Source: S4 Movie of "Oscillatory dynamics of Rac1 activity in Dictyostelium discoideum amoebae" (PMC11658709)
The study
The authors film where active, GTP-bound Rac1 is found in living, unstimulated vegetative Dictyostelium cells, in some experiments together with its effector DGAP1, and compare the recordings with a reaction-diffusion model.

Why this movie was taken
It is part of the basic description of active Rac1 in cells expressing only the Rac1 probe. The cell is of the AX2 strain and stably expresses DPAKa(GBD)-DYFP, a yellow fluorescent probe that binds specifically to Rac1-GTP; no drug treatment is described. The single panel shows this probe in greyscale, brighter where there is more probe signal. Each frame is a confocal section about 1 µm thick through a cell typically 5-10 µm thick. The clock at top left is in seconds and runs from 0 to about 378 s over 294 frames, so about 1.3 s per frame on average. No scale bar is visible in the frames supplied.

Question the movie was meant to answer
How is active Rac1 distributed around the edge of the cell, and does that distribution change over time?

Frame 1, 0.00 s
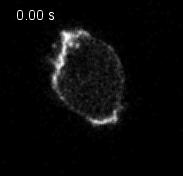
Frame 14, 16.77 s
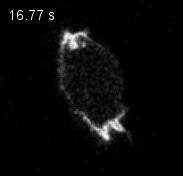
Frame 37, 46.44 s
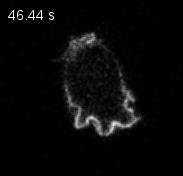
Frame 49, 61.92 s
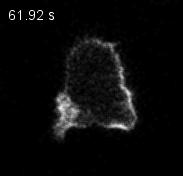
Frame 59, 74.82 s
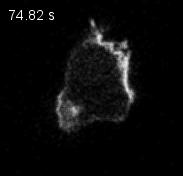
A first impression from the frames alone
The pair of Rac1-GTP domains swings between two roughly perpendicular axes and back, about twice. Seen: two opposed domains at the start, about 70° away at 89 s, near the original axis at 175-210 s, about 55° from the original (almost perpendicular to 195 s) at 268 s, and within about 20° of the original at 350 s. The axis turns back each time rather than rotating steadily. Known: shape oscillations with perpendicular re-extension have been described in Dictyostelium. Inference: each active domain may leave slow local inhibition, so quiet cortex becomes the favoured site, giving something like a standing oscillation. Caution: only about two cycles in one cell and one section; the notes report that smoothed random wandering gives an equally strong repeat in about 5% of trials.

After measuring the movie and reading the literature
Active Rac1 pair swings by ninety degrees repeatedly
In one amoeba two opposite patches of the active switch protein Rac1 moved four times to a roughly perpendicular axis, returning near the first axis after every second move, which is the pattern the authors themselves named the oscillating dipole and chose this movie to show.

This finding is the declared subject of the movie. The caption calls it a representative oscillating dipole with periodic 90-degree shifts, and S1B Fig shows the same cell.

Tests that came out weak or against come first. Surrogate wandering matches the probe-axis swing in 2-10% of trials. The one other oscillating dipole I opened, S8, is not significant on its own (5-18%). Many-cell and 3D tests cannot be run here. A one-sided intermediate at each turn was not significant. The body axis did not turn back each time: it went about 165° in one sense, then reversed. And the time base is disputed: S1B labels imply about 1.72 s per frame, the movie clock 1.29 s, so the return time is about 170 s by the clock or about 225 s by the labels.

What is seen: in one cell, the pair of active Rac1 patches changed axis four times, and in 4 of 4 changes the body axis at successive elongations differed by 73-80°, returning near the first axis at alternate steps. Body shape follows the same axis, and its swing is rare by chance (0.5% of surrogates or less), though I chose that test after seeing the data. The stationary dipole S6 keeps its axis and the rotating dipole S2 turns steadily, so the measure separates the cases.

The turns differ in route: splitting of one domain with loss of the opposite one in 2 of 4, sliding in 1, collapse and renewal in 1. In the collapse, signal falls to 0.55 and area to 0.71 of the mean, so a focus change may contribute; the last two turns show no such dip.

What is untested: cause. The first reader's slow local inhibition is of the same kind as the paper's GAP feedback, but no inhibitor is imaged. Nor can this movie say whether Rac1 leads shape, or whether the cups the authors mention set the angle.

Nearest earlier work: PMC2581918, which described perpendicular re-extension of vegetative Dictyostelium with 2.5-3.5 min periods in 2008; the source paper adds Rac1. What remains is an anecdote about how individual turns happen in one cell, and a mismatch between the figure's time labels and the movie clock, useful to anyone reusing the period.

Verdict: real in this cell, somewhat over-regularised in the description, already reported.

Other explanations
1. Smoothed random reorientation. For: probe swing matched in 2-10% of trials; S8 not significant; authors class 59 of 85 cells as random, so the cell was selected. Against: shape matched in 0.5% or less (post hoc). About 15%.
2. Domains leaving the 1 µm section. For: turn 2 dips to 0.55 signal and 0.71 area, turn 1 to 0.79 and 0.90. Against: turns 3 and 4 stay at 0.94 or more and show sliding or splitting in the section (a check for turn 4). About 8% as a full account; plausible contributor to turn 2. Needs 3D; cannot be run.
3. Repeated splitting of cups or protrusions, with geometry setting the angle and no oscillator. For: 2 of 4 turns follow a split; the paper calls some S4 domains macropinocytic cups. Against: 2 of 4 turns do not. About 20%, overlapping with the main explanation.
4. Steady rotation of a dipole. For: first-cycle body axis. Against: second cycle reverses. About 5%.

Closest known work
PMC11658709 (source, opened): same cell, same 90° shifts, same probe, with a model. Left over: only the sense and route of the individual turns.
PMC2581918 (opened): Dictyostelium 'oscillation' pattern with new pseudopodia perpendicular to the long axis, 6 of 53 vegetative cells; period 2.5-3.5 min for rotation and oscillation; shape and F-actin, not Rac1.
PMC2668753 (opened): pseudopod splitting, about 10% of splits Y-shaped, and de novo pseudopodia; no two-domain oscillator in the passages read.
PMC6799977 (opened): relaxation oscillator coupled to cell mechanics; its oscillatory cells spread and contract in the passages read.

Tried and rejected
Steady rotation (second cycle reverses; differs from S2). Duplicate frames or saturation. Section loss as the whole explanation (turns 3 and 4 do not dip). A regular one-sided intermediate (not significant). 'Turns back each time' (fails for the body axis in the first cycle). S8 as independent confirmation (not significant). My earlier statement that three turns had no comparable dip is narrowed: turn 1 dips to 0.79.

